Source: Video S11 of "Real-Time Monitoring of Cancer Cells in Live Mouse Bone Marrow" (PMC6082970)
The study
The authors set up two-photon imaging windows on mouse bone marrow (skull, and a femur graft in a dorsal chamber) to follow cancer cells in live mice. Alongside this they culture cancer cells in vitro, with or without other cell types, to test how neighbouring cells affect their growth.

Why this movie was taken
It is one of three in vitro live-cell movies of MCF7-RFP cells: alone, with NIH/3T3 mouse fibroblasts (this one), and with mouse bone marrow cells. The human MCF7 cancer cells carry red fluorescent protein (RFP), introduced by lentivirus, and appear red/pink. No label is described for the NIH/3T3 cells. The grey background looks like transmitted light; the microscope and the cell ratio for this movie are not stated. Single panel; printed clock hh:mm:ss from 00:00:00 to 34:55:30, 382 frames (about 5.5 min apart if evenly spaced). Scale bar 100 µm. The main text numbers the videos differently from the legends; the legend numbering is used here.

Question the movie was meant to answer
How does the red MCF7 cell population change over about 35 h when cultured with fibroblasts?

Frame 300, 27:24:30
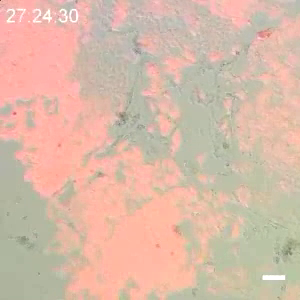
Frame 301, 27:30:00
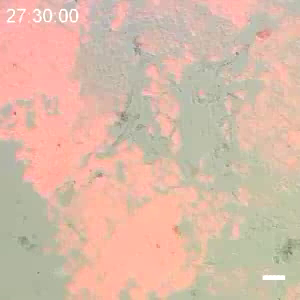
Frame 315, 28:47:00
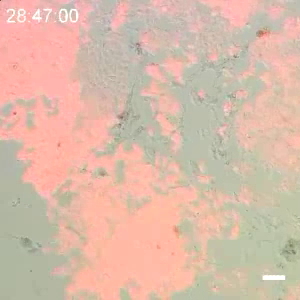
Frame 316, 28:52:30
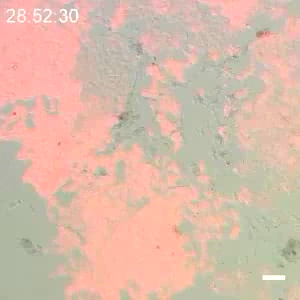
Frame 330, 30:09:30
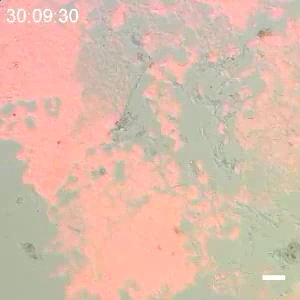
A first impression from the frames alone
An RFP-free pocket opens around the intruding body and lengthens behind it. Seen: at 27:24–28:47 the body is closely surrounded by RFP-positive cells, with at most a small halo. From about 30:15 it lies in an elongated RFP-free slot, roughly 100 µm long by 34:22. Its dark centre stays near the end away from the left island and creeps a few tens of micrometres that way, so 'paused' may be too strong. Inference: the slot could be the flat, unlabelled body and tail of a fibroblast, or a track where MCF7 cells parted and did not reseal. If so, at least one RFP-free hole in a cancer island would be a fibroblast's footprint, and loss of RFP area would partly report infiltration. A dying MCF7 cell retreating from its neighbours is an alternative.

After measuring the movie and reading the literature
Unlabelled body lies in widening cancer-island gap
In one spot of one fibroblast co-culture, a dark unlabelled body that crept into a red breast-cancer island ends up at the front of a non-red slot about 100 µm long, but 21 other enclosed non-red pockets there hold no such body, so this is one likely fibroblast in a gap and not shown to be a general effect.

What cannot be tested comes first. The fibroblasts carry no label, and there is no death dye or uncompressed channel, so who occupies the slot is unproven. The occupancy test that could be run was not decisive: the slot is the most textured and darkest of 22 RFP-free pockets even without its dark centre, yet 31% of slot-shaped patches of open area are as textured.

The slot itself is real. A dark, unlabelled body leaves the corridor between two MCF7 islands at frames 259-264 and moves into the upper corner of the lower island. It travels at about 35 µm/h in frames 276-294, then at about 5 µm/h, covering 38 µm more by the end. The red-free slot around and behind it lengthens from about 45 µm to 70 µm and finally about 100 µm. Colour in this file changes in 15-frame codec steps and reverses once, so the timing is soft. The end state is secure: the paper's RFP-only 36 h panel, Fig S3D, shows the same black slot.

The pocket did not simply open around the body. The body first followed a seam already poor in RFP and joined to the corridor gap. Red cells closed that seam behind it, and later the slot lengthened again. Directed motion, elongation and a trailing strip, with a cell-sized outline, make a spread fibroblast the likeliest occupant (0.6). A dying MCF7 cell fits poorly, since the body came from outside and did not fragment.

The strongest rival is that gaps open anyway. Only 1 of 22 enclosed pockets holds a persistent dark body. Of 11 pockets that cleared clearly since frames 284-298, 10 have none, and the slot ranks fourth in clearing. Monoculture islands also contain pockets. The body may occupy a gap it did not make; cause is untested.

The wider inference, that lost RFP area partly reports infiltration, is not supported. RFP area rose from 0.420 to 0.453 of the field, and the slot is about 0.5% of it. The paper plots relative fluorescence, not area.

Nearest known work: NIH3T3 are not repelled by HaCaT epithelial cells and intersperse with them in live 2D co-culture (PMC6589087). What is added here is one event's detail, a resealing seam and a lengthening slot in an MCF7 island. Labelled NIH/3T3 and the raw channels would settle it.

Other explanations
(a) Ordinary seam consolidation, with the body merely sitting in a gap: 0.25. For: 10 of 11 clearing pockets have no dark body, including (162,175), 4,600 µm², R-G 45 to 6, and (69,179), 2,600 µm², 41 to 14; the slot ranks fourth of 22 in clearing; monoculture islands also have pockets; the body used an existing seam. Against: the front advances with the body.
(b) Bare track not reseeded: 0.07. For: rear edge roughly fixed while the body advances; open-area patches have comparable texture. Against: the earlier track resealed.
(c) Dying MCF7 cell, or debris pushed by neighbours: 0.06. For: dark and granular like the many debris clumps. Against: came from outside the island without RFP, directed movement, elongation, no fragmentation over about 8 h.
(d) RFP-negative or dim MCF7 cell: 0.02. Dim MCF7 patches exist but are cohesive and lack dark centres.
(e) Codec or display artefact: excluded for the end state by Fig S3D; the timing of colour steps is partly codec.

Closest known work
Nearest: PMC6589087 (opened): live 2D co-culture of HaCaT with NIH3T3; fibroblasts are not repelled and form a homogeneous interspersed population, and epithelial clusters stay smaller. Same: NIH3T3 mixing with epithelial cells in time-lapse. Differs: HaCaT not MCF7, labelled fibroblasts. What is left as new is only the single-cell detail: entry along a seam that reseals, then a slot lengthening behind a slowed body, n = 1.
PMC10869726 (opened): NIH3T3 and HT29 segregate in 3D and enwrap on confinement; a few NIH3T3 intermix with HCT116. Differs: 3D capsules.
PMC2374484 (opened): MCF-7 on 3T3 monolayers grow in tight clusters without visible intercellular space. Same pairing; endpoint only, no fibroblast entry found in the passages read.
PMC3296689 (opened): MCF-7 and normal breast fibroblasts form heterotypic cadherin-23 adhesions; no island entry in the passages read.

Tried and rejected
Per-frame thresholds at R-G < 35 or < 45 intermittently merged the slot with the neighbouring pocket (6,000-12,000 µm²); replaced by codec-group means along the path. Spatial and temporal luminance variation did not separate slot from open corridor. A first comparison with two pockets made the slot's rear look distinctly darker (174-179 against 182-187); extended to all 21 other pockets and to open-area patches it became suggestive only. 'Lost RFP area partly reports infiltration' came out against: RFP-positive area rose from 0.420 to 0.453 of the field over frames 284-382, and the slot (about 4,300 µm²) is about 0.5% of it. Automatic tracking before about frame 255 jumped between dark objects, so earlier identity is by eye only. Holes in monoculture were counted with a different threshold (raw red < 90), so the two counts, 22 and 21, are not a rate comparison.

